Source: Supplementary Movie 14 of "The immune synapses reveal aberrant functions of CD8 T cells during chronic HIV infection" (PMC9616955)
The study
The authors place primary human CD8 T cells, from blood of people with or without HIV, on glass-supported planar lipid bilayers that mimic a target cell surface. The bilayers carry fluorescent anti-CD3 antibody (engages the T-cell receptor complex) and ICAM-1 (ligand of the integrin LFA-1). They compare the contacts the cells form and how the cells release granules there.

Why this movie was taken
It is one of a set showing degranulation in cells with different types of contact. One cell is followed. Blue is Cy5-labelled ICAM-1 in the bilayer (wide-field); it brightens where it accumulates under the cell. Red is Alexa Fluor 568 anti-CD107a Fab in the medium (TIRF); it marks CD107a exposed at the cell surface when granules fuse. The anti-CD3 channel is not shown here. Single panel, 28 frames, one per minute, starting about 2 min after cells were allowed to contact the bilayer. No clock or scale bar is visible in the frames seen; this cell's donor status and subset are not stated.

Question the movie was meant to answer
Where and when does granule release appear relative to the ICAM-1 contact, and how does the contact itself behave over time?

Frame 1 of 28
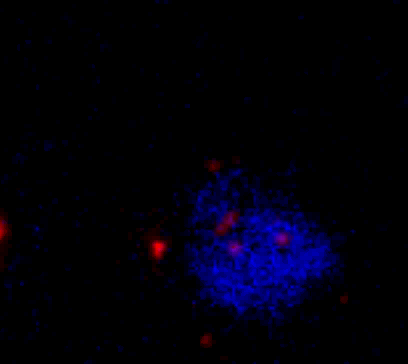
A CD8 T cell has just settled on a bilayer standing in for a target cell, and its integrin LFA-1 is already binding ICAM-1: mobile ICAM-1 has gathered beneath the cell into a broad, mottled patch, denser on one side. In stable synapses described in other work, TCR signalling drives actin spreading and LFA-1 activation, and ICAM-1 sorts into a ring around central TCR clusters. That ring seals the contact while microtubules carry lytic granules carrying perforin and granzyme to the membrane. A motile contact, or kinapse, has a broken, asymmetric adhesion instead. Granule fusion exposes the lysosomal protein CD107a to the Fab in the medium, so the movie tests whether release occurs inside the adhesive contact, and whether that contact holds.

At about 2 min, the cell has adhered but shows no closed ICAM-1 ring. A few weak CD107a spots lie within the footprint, one of them elongated; they could be early fusions, or CD107a already on the surface. The brightest spots lie outside the patch, where this cell has no evident adhesion, so they are more likely Fab aggregates or material on the bilayer than release into this contact. Spots that appear later beneath the cell will be stronger evidence of degranulation.

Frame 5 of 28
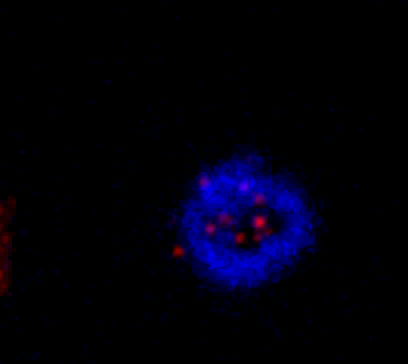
The cell has turned its adhesion into a synapse-like ring and now exposes CD107a mainly inside it. The ragged patch rounds up within a minute, then ICAM-1 clears from the middle, first as a slit at about 4 min and then as a wider hole within a continuous ring. TCR-driven actin flow probably sweeps LFA-1–ICAM-1 bonds outward while engaged TCR takes the centre; a companion movie of this same cell shows anti-CD3 gathering there.

CD107a spots lay in a row under the cell at 3 min, before the hole opened, so a closed ring may not be needed for the first release. That is early: in CTLs meeting target cells, granules reached the synapse after about 6 min (PMC4448150). The row weakens as the slit forms, but its brightest spot is back at 5 min in nearly the same place, now inside the hole, so ICAM-1 seems to clear around an early exposure site. By 6 min several separate spots sit in the hole and along its inner edge, though total CD107a is still about what it was at 3 min. New foci this fast suggest repeated granule fusion, probably at an actin-poor centre, although clustering of CD107a already exposed could contribute. A few spots overlie the ring where it bulges outward and one lies just beyond it, so release may not be strictly central.

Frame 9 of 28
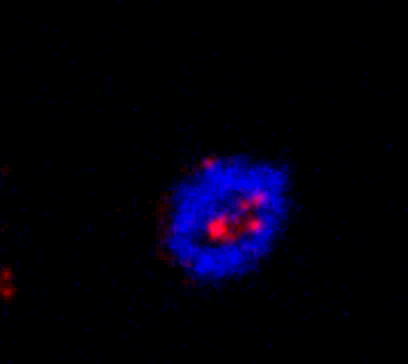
The cell keeps its synapse closed while CD107a builds up inside it, about threefold in total between 6 and 10 min, so degranulation appears to continue within a stable adhesive seal. The scattered spots give way by 8 min to a brighter cluster at one end of the ICAM-1-poor centre, around the site already bright at 5 min, which becomes a bar across it by 9 min. At 10 min a still stronger focus lies at the opposite end, while the first end keeps bright foci of its own. A second site added to the first suggests fresh granule fusion, although at one frame per minute, drift of already exposed CD107a along the membrane could contribute.

The ring itself is not rigid: its centre narrows gradually and ICAM-1 creeps into it by 9 min, and by 10 min the contact is smaller and oval, with denser ICAM-1. Actomyosin contraction could compact it this way without breaking it. Release may not be wholly sealed in: separate CD107a spots show at or just beyond the outer ICAM-1 edge at 7, 8 and 10 min, and a faint fringe along one flank from 9 min could be membrane close to the bilayer but little bound to ICAM-1. These are too weak and brief to call peripheral release.

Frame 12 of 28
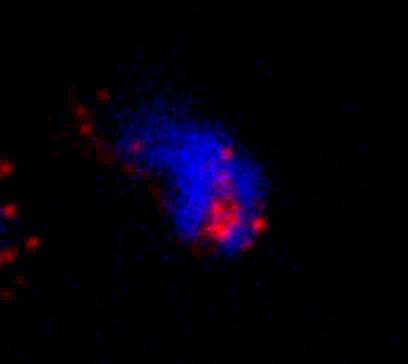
The cell breaks the symmetry of its synapse and shifts toward a kinapse-like contact, while CD107a stays concentrated at what is now probably its rear. At about 11 min the adhesion is beginning to taper, but ICAM-1 still rings a narrow central gap, into which CD107a has merged as a brighter bar. By 12 min the contact has stretched into a teardrop with the gap, still enclosed, left at its blunt end. By 13 min weak ICAM-1 fans out at the advancing end and the ring opens beside the CD107a cluster at the other, leaving an arch. Actin protrusion probably builds new LFA-1 bonds in front as the rear loosens. In other T cells WASP-dependent actin foci and myosin tension keep the synapse symmetric, and it breaks when that tension decays (PMC7049817), so relaxation is as plausible here as contraction.

The CD107a cluster persists but changes shape each minute, so ongoing fusion and redistribution of exposed CD107a are both possible. At 13 min separate foci also line up within the ICAM-1 arch ahead of it, and a bright one appears at the outer ICAM-1 edge, which could mean release or leakage of CD107a beyond the seal. The faint flank fringe now extends alongside and past the advancing adhesion with discrete spots, probably surface CD107a on a thin protrusion poorly bound to ICAM-1.

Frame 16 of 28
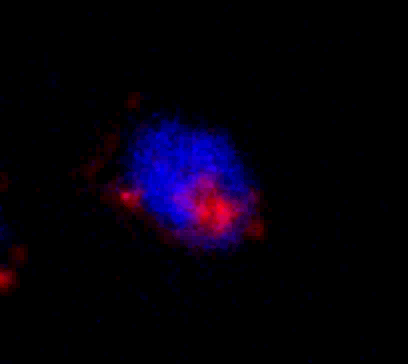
The cell does not follow its symmetry break with sustained migration: it pulls the contact back together almost in place and reseals its rear, while CD107a exposure climbs on one side. At 14 min ICAM-1 fills in the advancing end and again surrounds the CD107a-rich gap, now off-centre, with only a weak wall behind it. The contact is still elongated at 15 min, rounds up at 16 min, and is slightly longer again at 17 min. New LFA-1 bonds probably anchored the protrusion before actomyosin contraction compacted it. The kinapse-like shift at 13 min therefore now looks transient, though a symmetric ring has not returned.

CD107a sits in the gap at 14 min with separate foci in the ICAM-1 ahead, then becomes a broader, smoother patch whose total by 17 min is about six times that at 6 min, the highest so far. Further granule fusion probably feeds this rise, and exposed CD107a spreading in the membrane could smooth it. So the peak comes in a lopsided contact, not in the round ring. The outer focus from 13 min dims by more than half but stays where it was, as if anchored to the bilayer. Another brightens on the opposite flank by 17 min, just beyond the ICAM-1 edge; peripheral release or gathered surface CD107a could produce it.

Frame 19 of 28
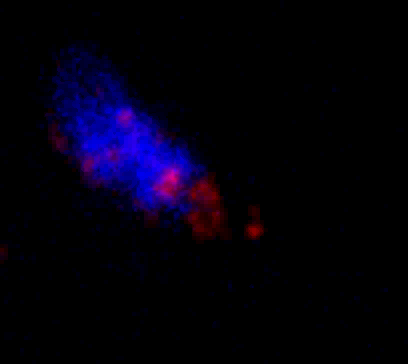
The cell now opens its contact again and moves off, its adhesion sliding away from the main site of CD107a exposure. At 18 min the CD107a patch splits into foci, still rimmed behind by thin, weak ICAM-1. By 19 min weak ICAM-1 spreads ahead, the rim is gone and the patch lies outside the rear edge, and by 20 min the contact is long and narrow. Actin protrusion probably makes new LFA-1 bonds in front while those behind are released. The compaction around 16 min was therefore a pause, not a return to stability.

The patch hardly moves while the adhesion leaves it, then loses about two thirds of its CD107a between 19 and 20 min. In the companion movie of this cell the anti-CD3 gathered there is nearly unchanged, so engaged receptor seems to stay at the old site while CD107a is carried off with the cell, internalised or dispersed. The small focus at the old contact edge, in place since 13 min, does not dim and is now well separate, which favours deposition for it. Flank foci instead travel with the cell. A compact focus within the rear ICAM-1 at 20 min, and a smaller one in the advancing half, may be new fusions, so release might continue without a ring.

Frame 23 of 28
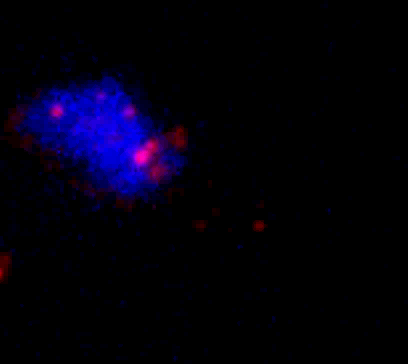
The cell keeps a ring-less, kinapse-like adhesion and probably goes on degranulating within it, but it makes little headway. Its leading end pulls back at 21 min, sends out weak ICAM-1 contact at 22 min, compacts at 23 min, then broadens to one side by 24 min, probably as actin protrusion alternates with contraction and then turns.

The rear CD107a focus spreads into a diffuse patch, while a new compact focus appears mid-adhesion at 22 min and brightens at 23 min, more like fresh fusion than spreading. It arises where the companion movie shows almost no anti-CD3, so release need not stay at the engaged-receptor zone. By 24 min it lies with other foci near the rear, having drifted backward, perhaps on retrograde actin flow. The small focus first seen in the advancing half at 20 min behaves differently, holding its place on the bilayer as the adhesion shuffles over it. Another focus appears near the new front at 24 min.

The patch left behind loses nearly all its CD107a by 23 min, although the isolated outer focus stays as bright and anti-CD3 persists at the site. Bleaching is therefore unlikely, and little of that patch was deposited as stable CD107a; only small fixed spots remain.

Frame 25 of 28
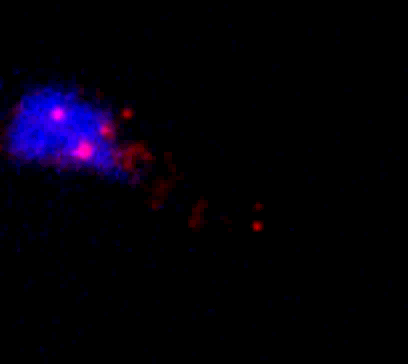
The cell now makes clear headway, and some of its CD107a stays behind, giving the best evidence yet for deposition. From 24 to 26 min it withdraws its broad rear into a narrow tail while the front extends, then pulls back slightly; contraction releasing rear LFA-1 bonds probably dominates. ICAM-1 remains a ring-less patch.

The focus that appeared in the advancing half at about 20 min has held its place while the whole adhesion passed over it: it is inside the rear flank at 24 min, meets the retreating edge at 25 min and lies outside it at 26 min. The companion movie shows no anti-CD3 at this spot, so it was probably not left from the receptor zone. The focus near the front also stays put as adhesion shifts over it. Released granule material or anchored membrane could explain both. By contrast, the brightest rear focus moves forward with the cell and ends deeper inside the adhesion, so it is probably cell-bound, unless new fusion replaced it.

Weak CD107a strands trail along the path, over an anti-CD3 trail in the companion movie that reaches back toward the old synapse; they could be retraction fibres or deposits. Kinapses in other work shed TCR-rich microvesicles in such trails (PMC5775504). Isolated fixed spots sharpen at 26 min, so slight defocus dimmed them at 24 to 25 min, but the main old patch does not recover.

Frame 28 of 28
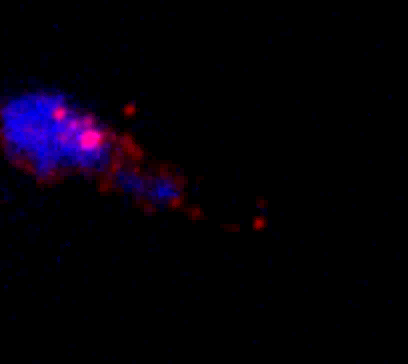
The cell ends the movie still polarised and ring-less, joined to a tail that grips ICAM-1 again. At 27 min a weak island of ICAM-1 appears behind the main adhesion, among the CD107a strands. It strengthens by 28 min and stretches backward by 29 min. In the companion movie the island lies beside anti-CD3 spots that have kept nearly the same place since 25 min, so the tail probably never lost its hold through TCR, and LFA-1 in it is re-forming bonds. Much of the strand material is then likely to be cell membrane, although shed vesicles among it are not excluded.

The brightest CD107a focus enlarges at 27 min and then stays almost still, while small foci appear between it and the front focus by 28 to 29 min. Total CD107a at the contact rises by more than half from 26 to 28 min while the isolated fixed foci brighten little, which suggests further fusion within the adhesion, though gathering of exposed CD107a is possible. The front and outer flank foci hold their places, which still fits anchoring or deposition. Front advance is partly hidden by the field edge.

Overall, release probably began as the synapse formed, built up inside its ring, reached a first peak once the contact had become lopsided, and likely continued in the motile contact without a ring.

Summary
A CD8 T cell uses LFA-1 to grip ICAM-1, while TCR signalling normally directs granules to the contact; fusion exposes CD107a to the Fab. At 2 min this cell had a broad ICAM-1 patch with a few ambiguous CD107a spots. By 4 to 6 min ICAM-1 cleared from the middle to leave a ring, around a site where CD107a was already bright at 3 min. Until about 10 min the ring stayed closed while it compacted, and CD107a built up about threefold in its centre.

The contact stretched at 12 min and the ring opened beside the CD107a cluster at 13 min, as the cell extended the other way. The rear resealed weakly at 14 to 17 min, when CD107a reached about six times its 6 min level. At 18 to 20 min the adhesion slid off its main CD107a patch. From then it kept a ring-less, kinapse-like adhesion, moving haltingly and then clearly forward, with new compact CD107a foci within it. By 29 min it trailed a tail bound again to ICAM-1. Changes in actin protrusion and myosin tension probably drove this, but neither was imaged.

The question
The movie answers partly. It shows the contact's behaviour clearly: patch (frames 1 to 2), closed ring (frames 3 to 10), stretching and then opening (frames 11 to 12), a lopsided, weakly closed contact (frames 13 to 17), then a motile contact without a ring (frames 18 to 28). CD107a lies mainly in the ICAM-1-poor gap, central at frames 4 to 10 and toward the rear at frames 11 to 17. Its first peak comes at frame 16, after symmetry is lost. A few foci lie on or beyond the ICAM-1 edge from early on. New foci within ICAM-1 at frames 18 to 23 and 26 to 28, with a second rise in the total, suggest that release continued without a ring. In the companion movie of this cell, roughly 70 to 95% of CD107a signal overlies anti-CD3 while the ring is closed, but only about 40% by the end. In the stable synapse filmed separately, CD107a stays mainly inside the ring.

Exact release times remain uncertain. Bound Fab reports accumulated exposure, the brightest foci saturate, and at one frame per minute new fusion cannot be separated from clustering or movement of CD107a already exposed. One cell cannot show how typical this is.

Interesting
First, a few CD107a foci stay fixed as the adhesion leaves them: one at the contact edge from frame 12, another that appears in the advancing half by frame 19 and ends up outside the cell's rear flank. The main patch is different: it loses over 90% of its CD107a by frame 22, while much of its anti-CD3 remains. The cell may deposit small amounts of granule material or membrane, perhaps resembling the cytotoxic attack particles (PMC8873490) or TCR-rich vesicle trails (PMC5775504) reported elsewhere. I am fairly sure that these foci stay put, but unsure what they are. Removing the cells and staining for perforin, granzyme B and membrane would distinguish these.

Second, the ring opens beside the CD107a cluster, and that side becomes the rear (frames 11 to 19). Granule and centrosome position may bias where adhesion fails, or a developing rear may gather CD107a. The association is clear here, but causation is a guess. In other T cells myosin tension sustains synapse symmetry (PMC7049817), so imaging centrosome, actin and myosin together, with myosin inhibition, would test the order.

Third, the tail regains ICAM-1 among CD107a-labelled strands (frames 26 to 28), beside anti-CD3 that has kept nearly the same place since about frame 24. LFA-1 may re-engage there and tether the cell; I am fairly sure of the contact, not its role. Membrane and active-LFA-1 labels, plus acute LFA-1 blockade, would test this.

